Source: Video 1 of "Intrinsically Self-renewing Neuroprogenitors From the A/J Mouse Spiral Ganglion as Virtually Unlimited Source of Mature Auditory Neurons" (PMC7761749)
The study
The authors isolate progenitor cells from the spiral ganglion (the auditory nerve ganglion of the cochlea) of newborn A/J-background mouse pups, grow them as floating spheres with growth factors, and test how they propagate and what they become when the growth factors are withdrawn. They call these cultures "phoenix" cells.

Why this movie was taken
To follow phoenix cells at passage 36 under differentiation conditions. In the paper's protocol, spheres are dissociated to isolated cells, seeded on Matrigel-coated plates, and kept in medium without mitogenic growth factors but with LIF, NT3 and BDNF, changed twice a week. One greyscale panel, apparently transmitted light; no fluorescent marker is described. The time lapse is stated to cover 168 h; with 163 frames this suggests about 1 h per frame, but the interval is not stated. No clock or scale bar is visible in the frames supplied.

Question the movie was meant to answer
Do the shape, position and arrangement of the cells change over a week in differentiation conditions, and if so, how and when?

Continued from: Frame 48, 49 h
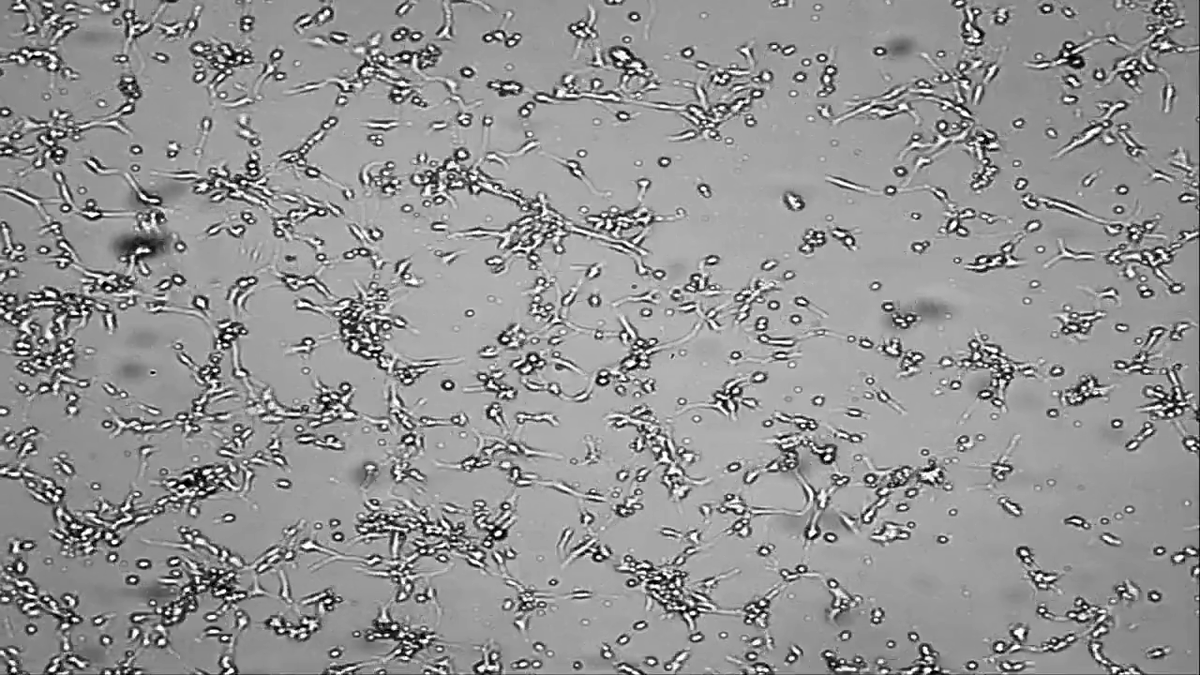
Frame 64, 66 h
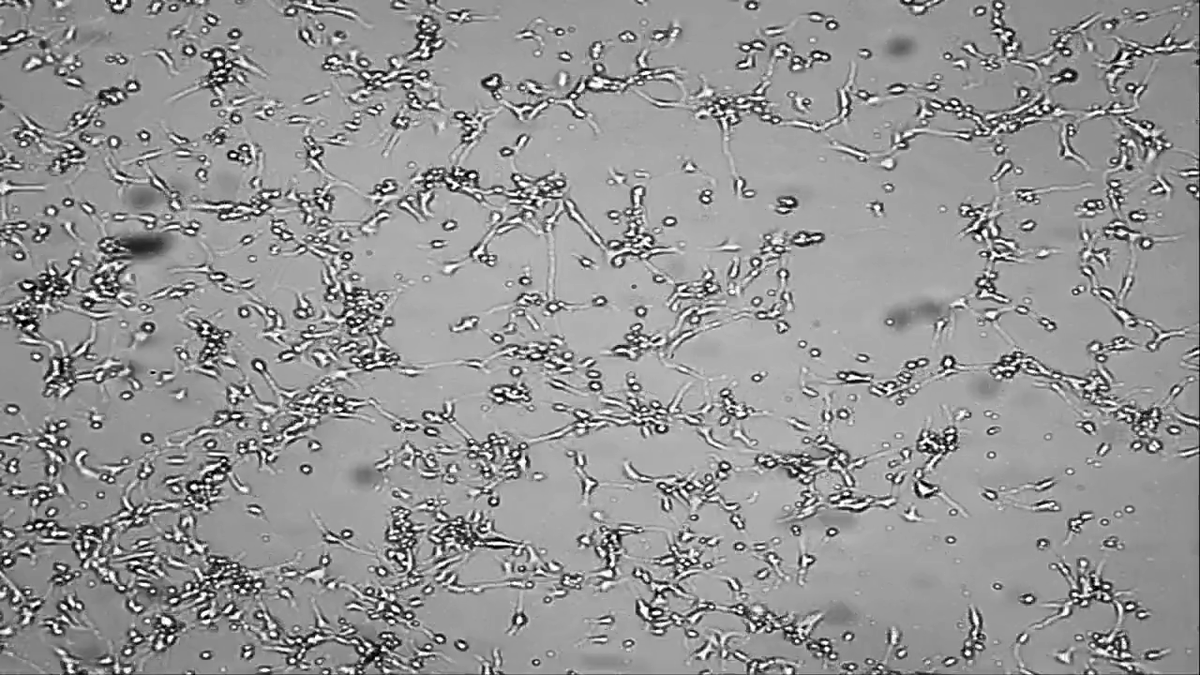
Phoenix cells are joining local cords into longer, branching paths across the sparse substrate, though hubs can still come apart. Across the upper field, cords that were separate at 49 h are nearly continuous by 66 h, and another chain spans the right side. Cells probably follow contacts and pull on one another, while Matrigel anchors the junctions.

The dense raft below the centre spreads into a horizontal string by about 61 h and then breaks into looser groups, so I overstated how reliably hubs outlast their links. The left-central hub does persist, and a thin process or chain joins it to a neighbouring group from about 57 h. Above the centre, the thick bundle opens into separate clusters. A process hangs from it by 51-52 h, lengthens downward, and by about 58 h is a straight strand meeting cells below; it is still there at 66 h. This gradual extension fits active outgrowth or a cell stretching between two anchors. Below centre, scattered cells gather into a new node between 61 and 66 h.

Round cells remain common, with no clear change in number. Long strands could be neurites, glial processes or stretched cells.

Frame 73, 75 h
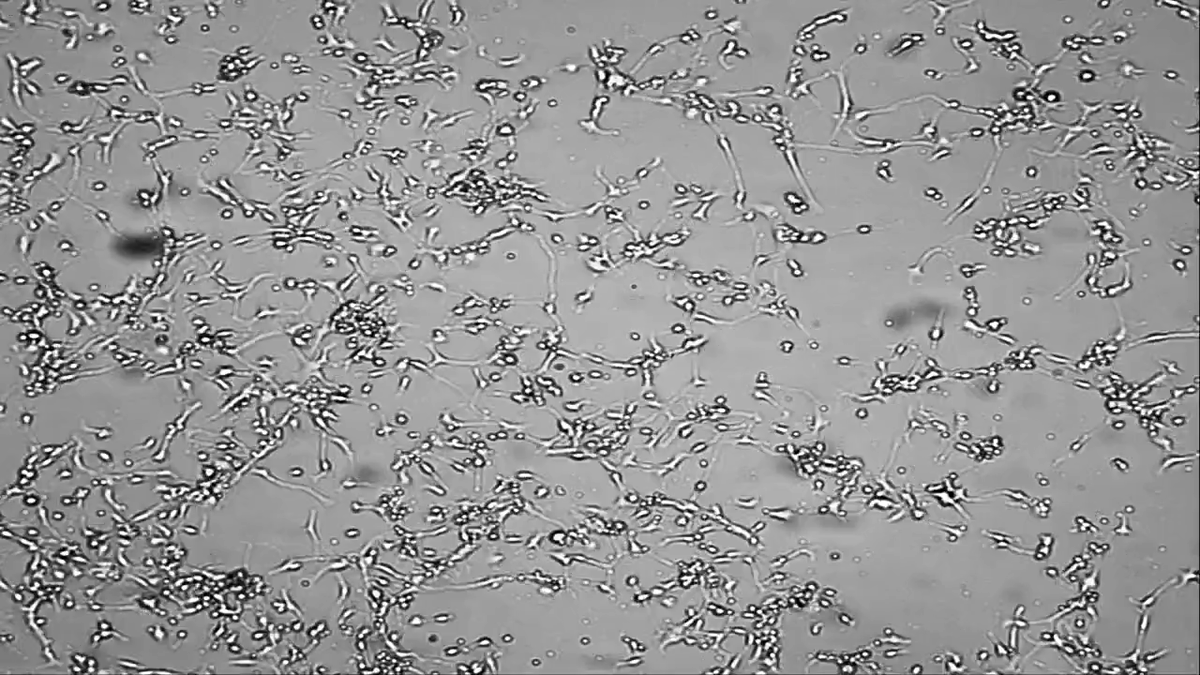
Phoenix cells can keep a link in place while exchanging what it connects to. The straight strand below the former thick bundle reaches down to the horizontal group by 67 h, is briefly joined by a shorter parallel strand near 71 h, and at 75 h still runs to that group. Its upper end now bends into a side cord as the cells above rearrange. Strong grip on Matrigel at its lower junction probably holds it while cells pull on the other end, though similar cells replacing one another along one path would look alike.

Other links turn over faster. The left-central hub persists and packs tightly, but its long process to the neighbouring group is lost by about 72 h, while a chain that formed on that group's far side by 71 h survives. Compact groups below loosen into short strings, and the upper cord loses its left part while a second hanging strand appears. So 66 h was not steady progress towards longer paths: the network is being rerouted, without clear change in cell number.

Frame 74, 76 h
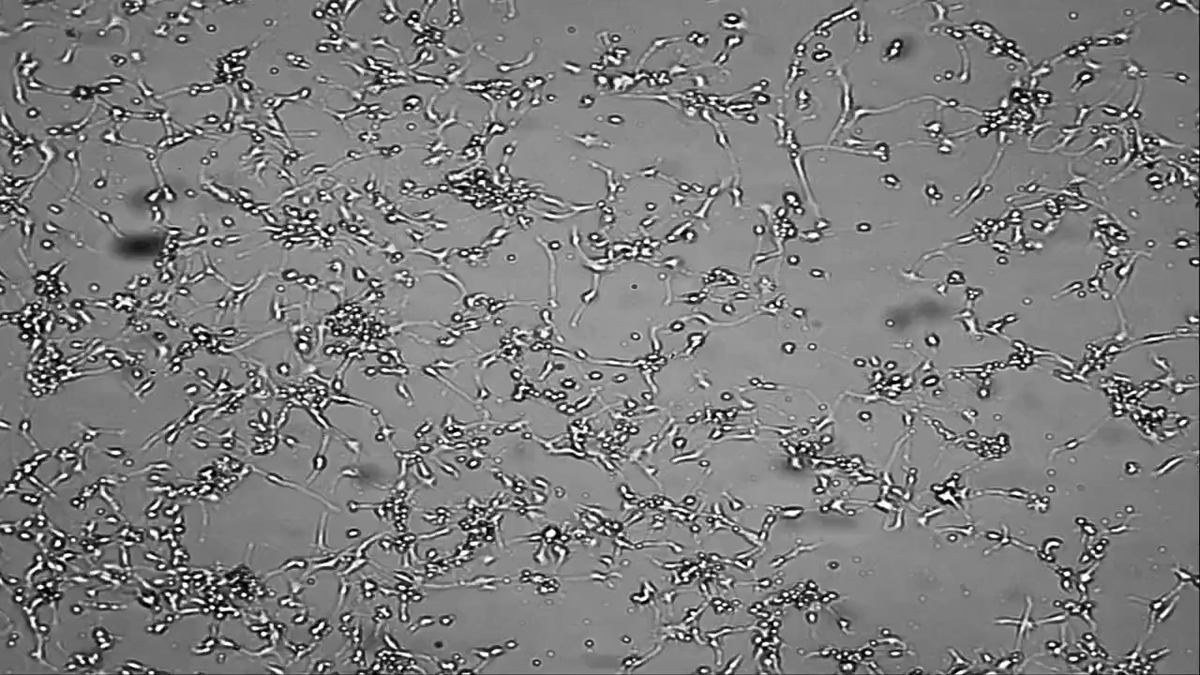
Phoenix cells can lose a multicellular cord within about an hour, and its cells are probably taken up by the clusters at its ends. Below the left-central hub, the diagonal cord that ran from the star-shaped group to a lower clump at 75 h is broken by 76 h. The lower clump is rounder and tighter, a small knot of cells is left near the star, and open substrate lies between. A weak contact under actomyosin tension may have given way and let both sides recoil, although active crawling could do the same. The illumination also dips here and recovers as it did when recording began, so the culture may have been disturbed, for instance by a medium change, and fluid shear cannot be excluded. The slender cell beside the cord is not lost with it: it now extends from the clump's edge.

Rerouting continues elsewhere. The straight strand near the centre persists but has lost its bend into the side cord, supporting a firmer grip at its lower end. In the upper field, the second hanging strand separates from its cord and lines up with an arched chain above. The left-central hub stays put, with no clear change in cell number.

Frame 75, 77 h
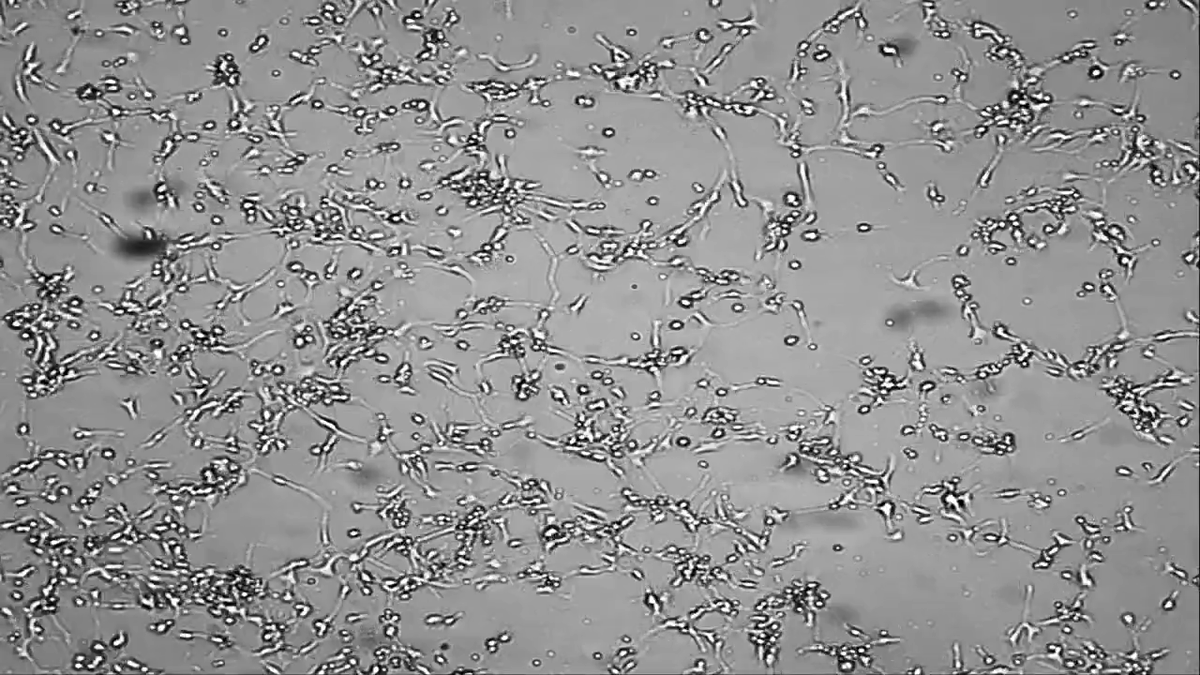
Phoenix cells lose some links and build others within the same hour, so local remodelling continues without a net move towards a denser or sparser network. The cord from the central junction to the small group on its upper right shrinks to a stub and a thin arc, while the junction gains bulk and keeps its left arm. The cells in that link probably retracted or crawled into the groups at its ends, leaving a fine tether. Above, the forked cell hanging from the cluster is no longer visible. It may have been drawn into the tighter cluster, with a lone spindle cell left nearby.

Other contacts form. In the upper field, the small node above the second hanging strand rejoins the cord it had left an hour earlier, through a new oblique stretch of cells, while its line to the arched chain thins to scattered cells. The strand itself shortens, thickens and parts from the node, as if contracting towards its lower end. The straight strand near the centre bends again at its top with its lower end in place, so its straightening was temporary. The left-central hub keeps its position but loosens, so firm anchorage does not require tight packing. Cell number shows no clear change.

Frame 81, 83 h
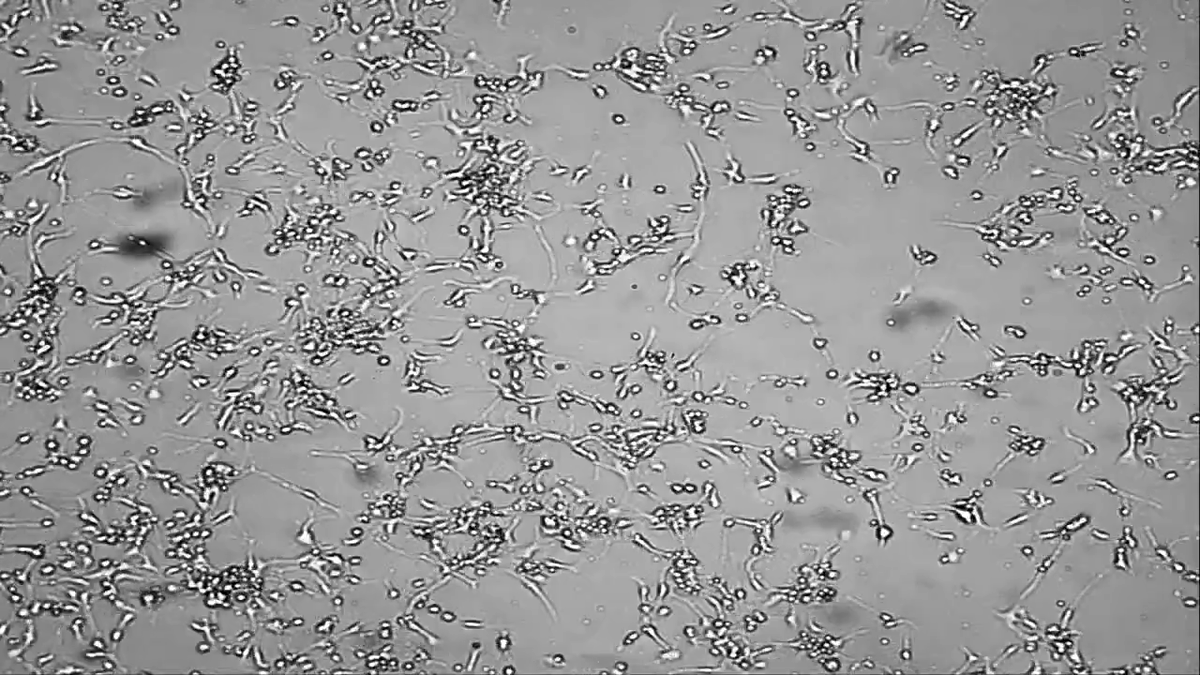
Phoenix cells are turning short strings into a continuous cord while other links change partners. Below the centre, neighbouring strings meet by 79-80 h, and the resulting horizontal, gently arched cord persists to 83 h. Cells probably crawl along and pull on each other until end-to-end contacts align under shared actomyosin tension, with Matrigel grip keeping the line spread.

Above the centre, a raft packs by about 79 h into a rounded cluster, which persists with spindle cells at its rim, while the left-central hub keeps its place. The straight strand beneath the new cluster also survives, but from about 80 h its lower end meets small cells beside it and no longer clearly joins the horizontal group below. Its lower grip is therefore less fixed than I suggested.

To its right, a long vertical strand develops between 80 and 83 h as the old connection to the upper cord is lost. Process growth or end-to-end cells could make it. Round cells remain common, with no clear change in number or lineage.

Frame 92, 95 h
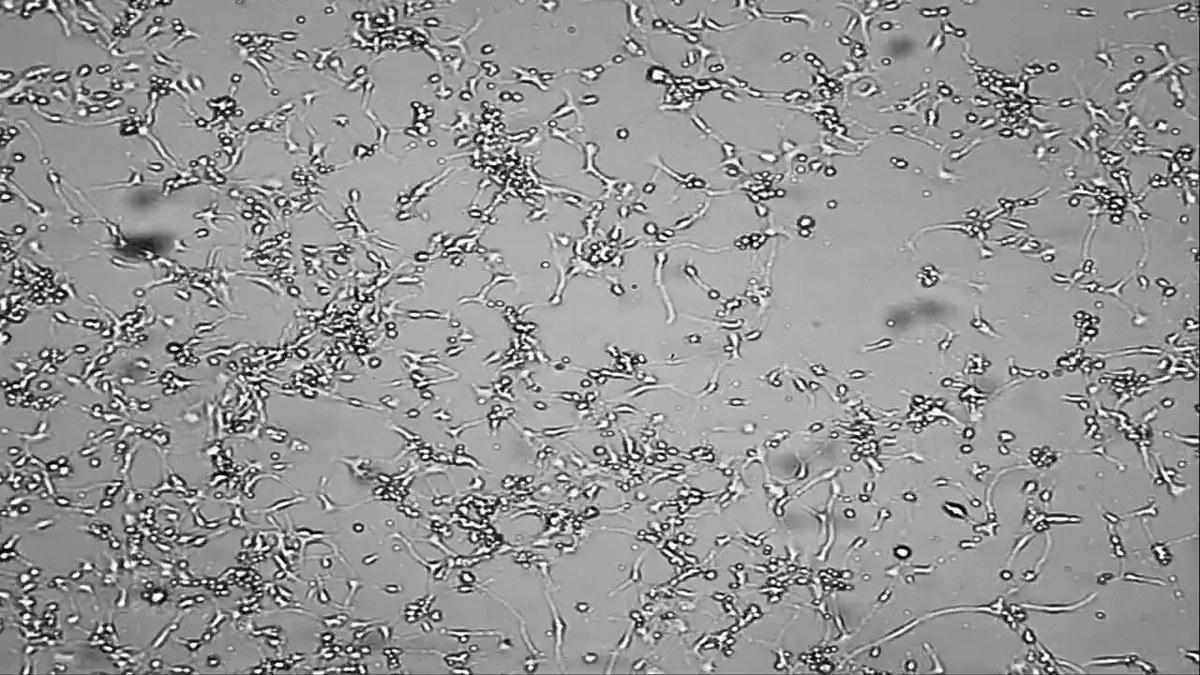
Phoenix cells are still exchanging cells between hubs, and neighbouring groups are merging. The left-central hub stays anchored. The fan below it rearranges into a horizontal string by 88 h, then closes in from about 91 h, and by 95 h the two form one continuous oblique band. The cluster above the hub does the reverse, loosening from about 88 h into scattered spindle cells, some of which probably crawled into the hub. Cell adhesion and contractility probably draw groups together wherever Matrigel grip at their rims weakens.

Links remain temporary. A chain between the hub and the large upper cluster is clear at 90-93 h but broken by 95 h. The arched cord below the centre has split into groups, so shared tension did not stabilise it.

At lower right, a long, smooth two-armed strand is evident by 90 h and lasts to 95 h. Spanning many cell bodies, it could be neurites, glial processes or stretched cells end to end. Round cells remain common, with no clear change in number.

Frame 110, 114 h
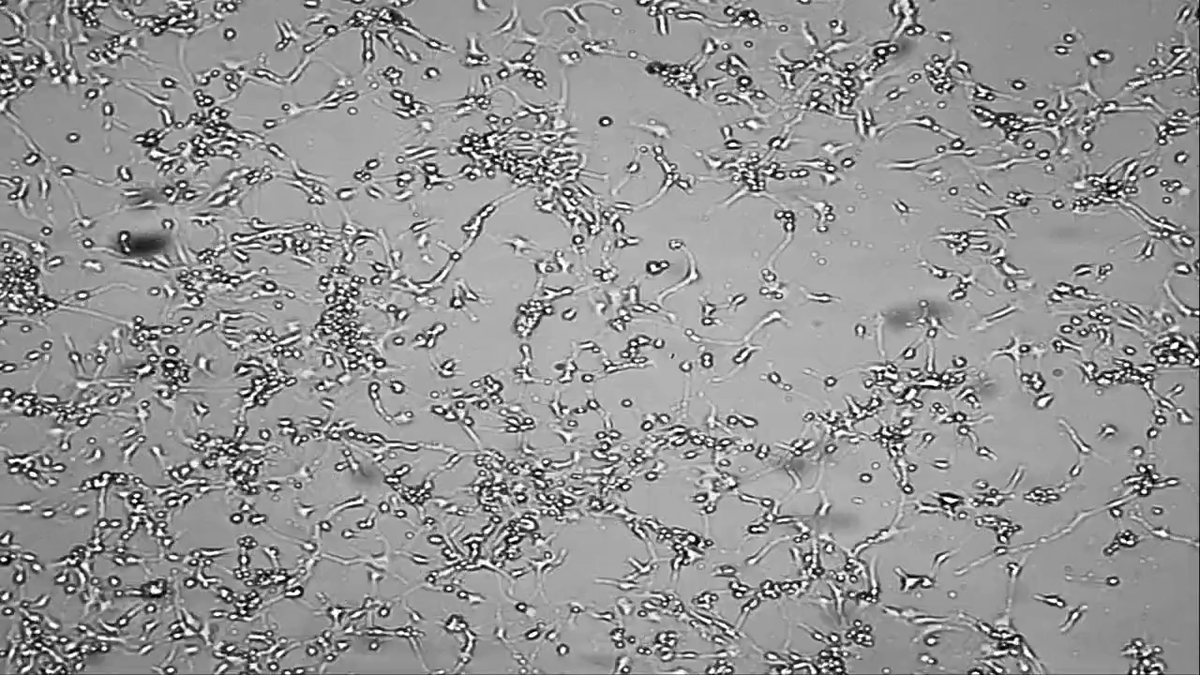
Phoenix cells keep a few packed groups in place while rebuilding the routes between them. Left of centre, the oblique band seen at 95 h has resolved back into the hub, now an upright clump. The link to the large upper cluster, broken at 95 h, is largely re-formed by 114 h as a new diagonal cord. Cells probably regrow contacts along favoured gaps, perhaps guided by residual adhesion tracks.

Between the upper cluster and the junction below it, parallel processes bridge the gap by 107 h. The cluster's lower edge then extends along this route while the junction loosens, which fits contact-guided migration with actomyosin pulling. Nearby, a string of mostly round cells elongates by 104 h, then detaches below and compacts.

The straight strand merges into the group beside it by about 101 h. The longer strand to its right, seen since about 83 h, bends by 98 h and remains as one S-shaped cell at 114 h, favouring a stretched, motile cell over a fixed neurite. At lower right, one arm of the smooth arch holds until about 103 h, then becomes a shorter, branched link. The node at its end stays, and by 114 h a cell above it sends a long process down to it. Cell number shows no clear change.

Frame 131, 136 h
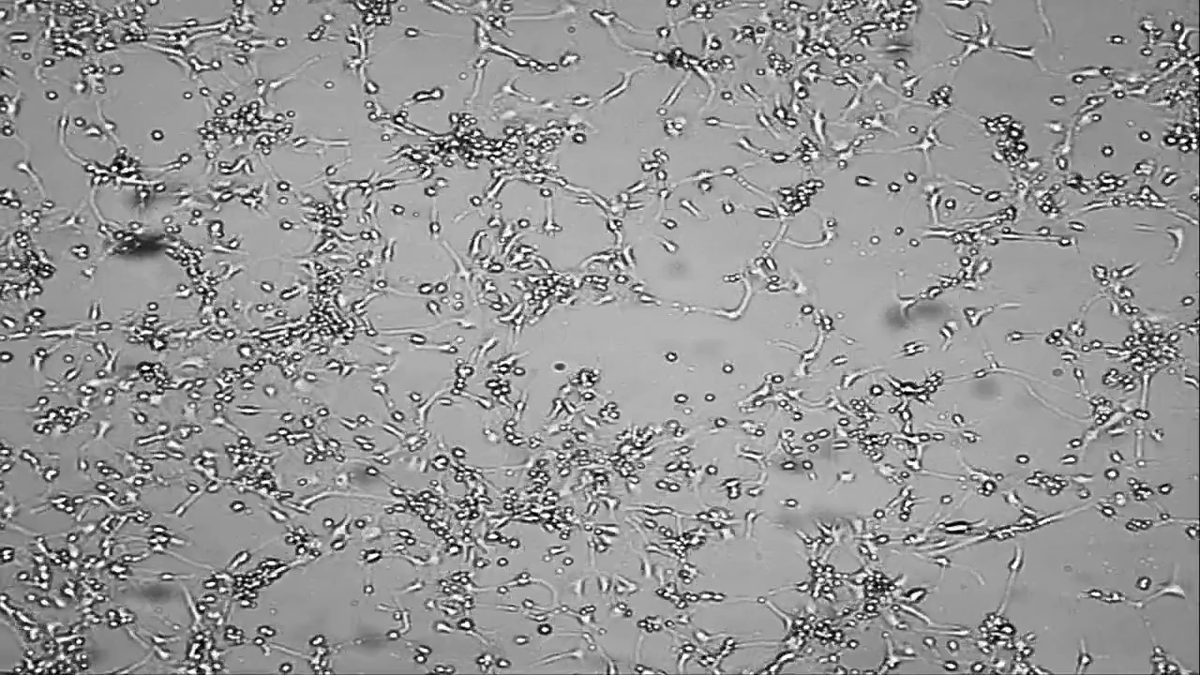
Phoenix cells again swap one route for another between fixed groups. The re-formed cord from the large upper cluster to the left-central hub stays continuous to 117 h, fragments by 121 h and is lost by 125 h. The hub holds its place and extends upward, and by 131-136 h loose chains approach it from the cluster's left side. Firm Matrigel grip probably anchors the hub while actomyosin tension breaks weaker contacts and crawling cells re-form them.

To the right, a compact group stretches by 125 h into a vertical string joined to the cells above, then shortens and gathers into a broader group by 136 h. Adhesion and traction therefore shift within the same site. Cords beyond it now nearly ring a cell-free space, partly along the same curved cell that was S-shaped at 114 h.

At lower right, the cell above the node becomes clearly bipolar: one process stays on the node, the other meets the oblique chain above by about 125 h, and its body moves by only about two cell widths up to 136 h. Some links are therefore stable while others turn over within hours. The shape suits a young neuron or a glial cell. Round cells remain common, with no clear change in number.

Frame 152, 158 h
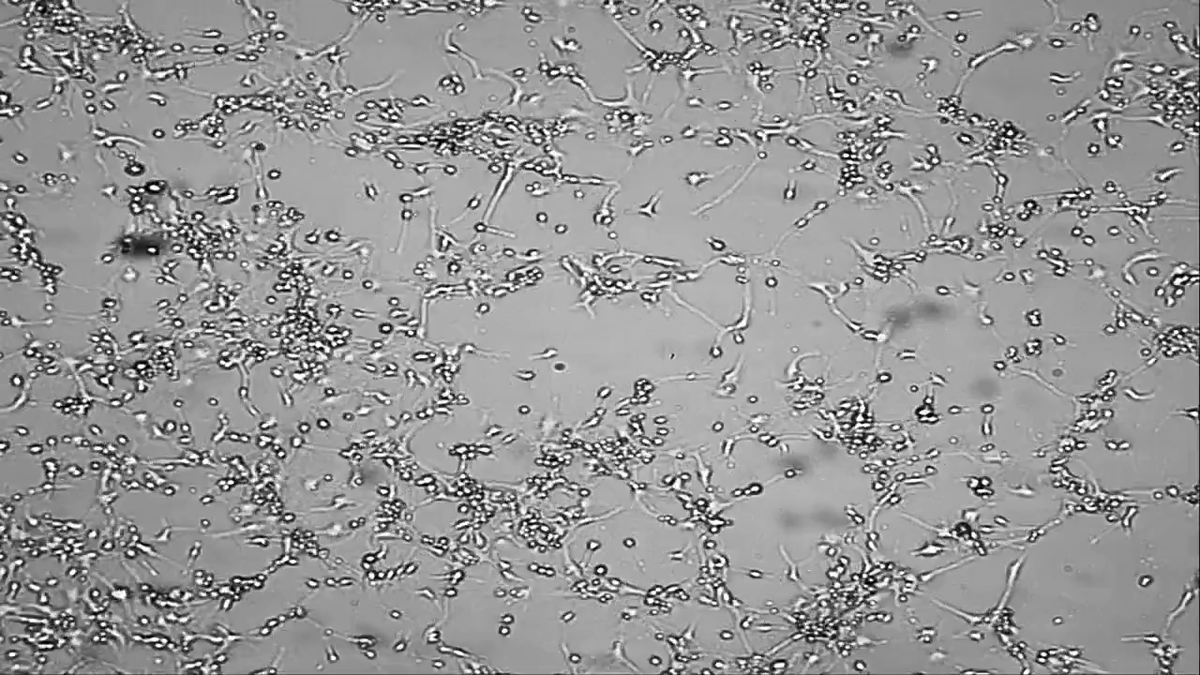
Phoenix cells are still stretching compact groups into cords and pulling those cords apart, so almost a week without mitogens has not fixed the network, although its hourly turnover is now clearly slower than before 80 h. The broad group beside the cell-free space flattens into a horizontal string by 143 h, and by 150-154 h it is a nearly continuous cord along that space's upper edge. By 158 h the cord has parted into a left string and a star-shaped right group. A straight process now hangs from the left part. Crawling and shared actomyosin tension probably aligned the cells, and then a weak contact gave way.

Nearby, the dense lower-central band breaks up from about 150 h into smaller clumps around open gaps, while the upper cluster flattens into a long raft almost joined to its left neighbour. The left-central hub stays intact but has shifted a few cell widths away from the cell-free space, so it can creep as a group. The loose chains from the upper cluster have not matured into a lasting link.

At lower right, the bipolar cell still spans the same node and chain, so it has outlasted most links around it. Stronger adhesion or maturation could explain that; lineage remains unreadable. Round cells remain common, with no clear change in number.

